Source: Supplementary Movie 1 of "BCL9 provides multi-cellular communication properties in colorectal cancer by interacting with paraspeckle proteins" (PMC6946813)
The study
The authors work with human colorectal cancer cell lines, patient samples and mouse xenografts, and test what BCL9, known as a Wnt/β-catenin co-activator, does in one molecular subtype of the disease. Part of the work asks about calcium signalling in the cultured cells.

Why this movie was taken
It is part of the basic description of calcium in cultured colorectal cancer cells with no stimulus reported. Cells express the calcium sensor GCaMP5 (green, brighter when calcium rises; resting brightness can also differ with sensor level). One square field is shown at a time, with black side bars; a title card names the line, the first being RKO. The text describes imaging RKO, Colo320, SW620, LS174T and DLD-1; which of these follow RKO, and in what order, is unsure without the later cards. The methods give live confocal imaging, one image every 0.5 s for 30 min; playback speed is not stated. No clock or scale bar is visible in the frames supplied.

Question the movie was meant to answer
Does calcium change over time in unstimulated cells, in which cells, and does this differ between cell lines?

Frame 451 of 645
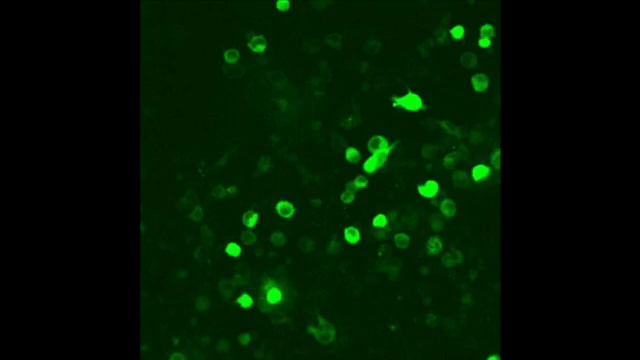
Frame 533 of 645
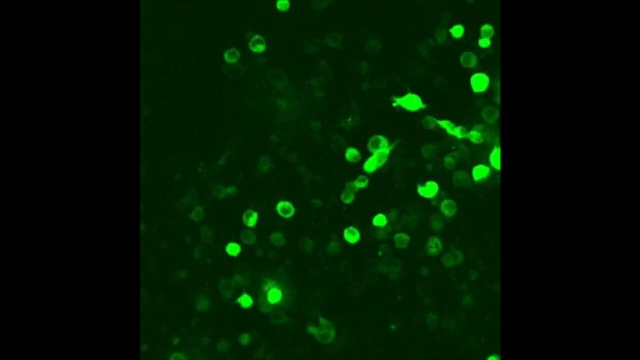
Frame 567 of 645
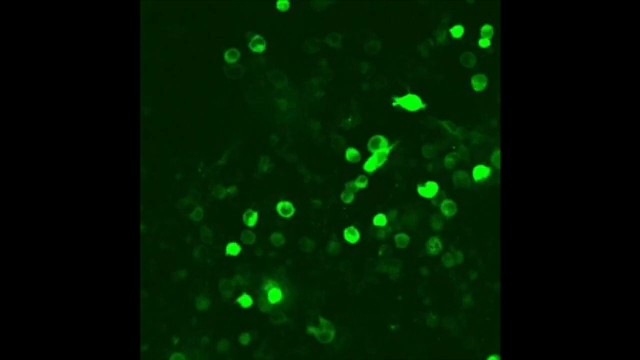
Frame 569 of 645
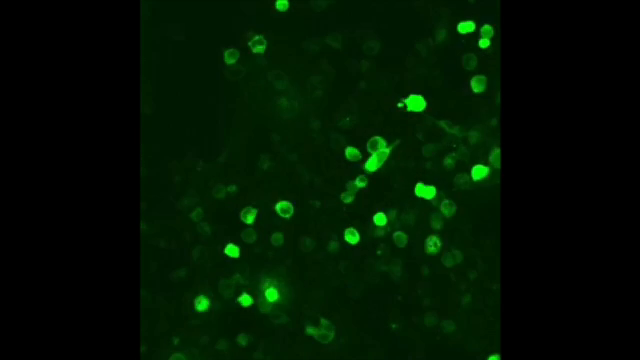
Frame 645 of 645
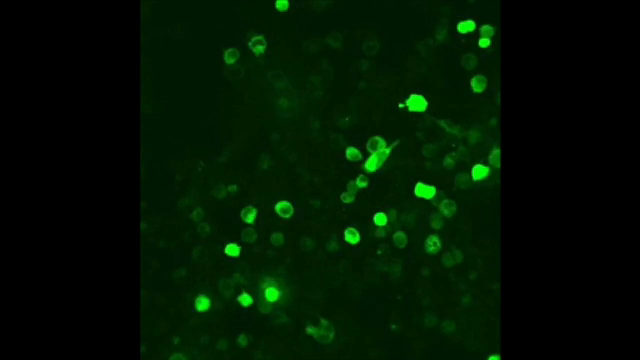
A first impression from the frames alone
Two group calcium events pass through the same three cells in opposite order. Seen: in the first event the larger rounded cell rises at about 523-525, the dimmer one peaks near 535-539, and the one near the upper margin peaks last and weakly, near 547. In the second event the upper one rises at about 585 and saturates, the dimmer one follows at about 596 and the larger one at 602-605. Known: secreted ATP or gap-junction spread can carry calcium waves between cells. Inference: the cells have no fixed pacemaker or one-way wiring, and response size depends on distance from the source, as expected of a diluted messenger. This contrasts with the isolated transients in the RKO field and is not in the background.

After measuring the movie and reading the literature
Two calcium waves cross three cells in reverse
In one field of unstimulated colon cancer cells, two calcium waves about ten minutes apart began at different places and reached the same three cells in opposite order; the source paper already draws this reversal for two of the three.

The mechanism is untested: no blocker or perfusion can be applied to a movie, and diffusion could not be told from relay. What is seen is narrower but firm. In one Colo320 field, 3 of 3 named cells respond in 2 of 2 events, in exactly reversed order: A, B, C at frames 521.2, 531.9 and 536.7, then C, B, A at 584.0, 595.3 and 600.8. The cut at 567/569 lies between the events and leaves order within each intact, though the frame gap is not real time.

Both events are wider than three cells. The first starts among margin regions tied within sampling and recruits a cluster and a thin process. The second starts at the upper margin, recruits a spindle cell and sends a branch leftward. Most responders join only one event. A, B and C lie between the two starting zones, which explains the reversal.

Arrival rises with distance from a fitted source more than in shuffled data, in 2 of 2 events, with 9 or 11 regions (p 0.016 or lower). Against this, fixing the source at the first-listed cell gives weak order in event 1 (rho 0.45, p 0.09) and modest order in event 2 (rho 0.60, p 0.04), and automatic regions gave no useful fit. The source may be broad, multiple or off-field. Two events cannot establish that no pacemaker exists.

Dilution with distance is not shown. B and C respond less when later, but A clips the display both times, C clips once, and amplitude across 11 regions shows no significant fall (p 0.28-0.37).

The source paper already displays these events. Fig. 4a, at 833-840 s and 1431-1440 s, marks different starting cells and draws arrows from A on to B in the first event and from C to B to A in the second; no arrow reaches C in the first. Fig. 4b shows two clusters sharing two cells that match A and B. The text infers a contact-independent secreted factor. Fig. 4a also draws spread in RKO, so the reader's contrast fails. Figs 5 and 7 treat the factor and model; Supplementary Figs 11-13 were not available.

Nearest papers opened apart from the source describe evoked ATP waves in astrocytes and cancer monolayers; in astrocytes distal responses did not shrink with distance. What is left as new is C's weak late response and the arrival fit: minor details. Verdict: true observation, ordinary explanation, essentially in the source paper.

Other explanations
1. Regenerative relay, or a mixture, instead of passive diffusion: not excluded, about 0.45. Linear and squared fits are equally good (R2 0.82/0.87 in event 1, 0.92/0.91 in event 2). Fitted speeds agree (6.7 and 7.1 px/s if one frame number is 0.5 s) while squared-distance slopes differ 2.5-fold; sources are free and leave-one-out ranges wide, so only a slight lean to relay.
2. Contact or gap junctions: part of event 1 follows a thin process and thin links between A, B and C could be unseen; about 0.2 as a contributor.
3. Off-field cell damage or a brief medium flow: not testable; about 0.15. Different directions argue against steady one-way flow.
4. Several independent sources or a broad front: not excluded, especially for event 1 (tied margin onsets); about 0.25. It would keep the reversal but weaken a point source.
5. Unrelated transients coinciding: <0.05; traces are flat before and after.
6. Splice, compression or bleed-through making the order: <0.03; faint regions next to bright cells (margin, 'mid') may contain halo, but A, B and C do not depend on them.
(Rivals 1-4 can overlap.)

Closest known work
Nearest: PMC6946813 (source; opened): same cells, same events, starters and directions drawn. Left over: C's weak, late response in event 1 and the fit of arrival to distance.
PMC5640625 (opened): mechanically evoked astrocyte waves, fast through gap junctions, slower distally by diffusing ATP (about 9 um/s); distal response size did not decline with distance, against the reader's expectation. No reversal in the passages read.
PMC2857883 (opened): scrape-evoked, apyrase-sensitive waves in A549 and PC3 cancer monolayers; no spontaneous waves or reversal in the passages read.
PMC12153901 and PMC5317010: search openings only, not opened; a review, and waves in coupled fly epithelium.

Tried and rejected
Automatic low-threshold regions: mostly drifting cell rims; the distance fit failed (R2 0.17-0.30). In that call, event-2 amplitude did fall with distance (rho -0.59, p 0.001) but the rim regions make it unreliable, and event 1 showed none (rho 0.04). Hand-picked regions were then used; including all 11 did not change the free-source result, but a fixed source gave weak ordering in event 1. Amplitude against distance from the first cell: rho -0.55 and -0.59, p 0.08 and 0.06; from the fitted source, p 0.28-0.37. Response width: no trend (p 0.83, 0.26). Diffusion against relay: undecided. Splice, compression and saturation as causes of the order: rejected. No physical speed is given: the figure's scale bar would imply very small cells, and playback timing is only inferred from matching panels.

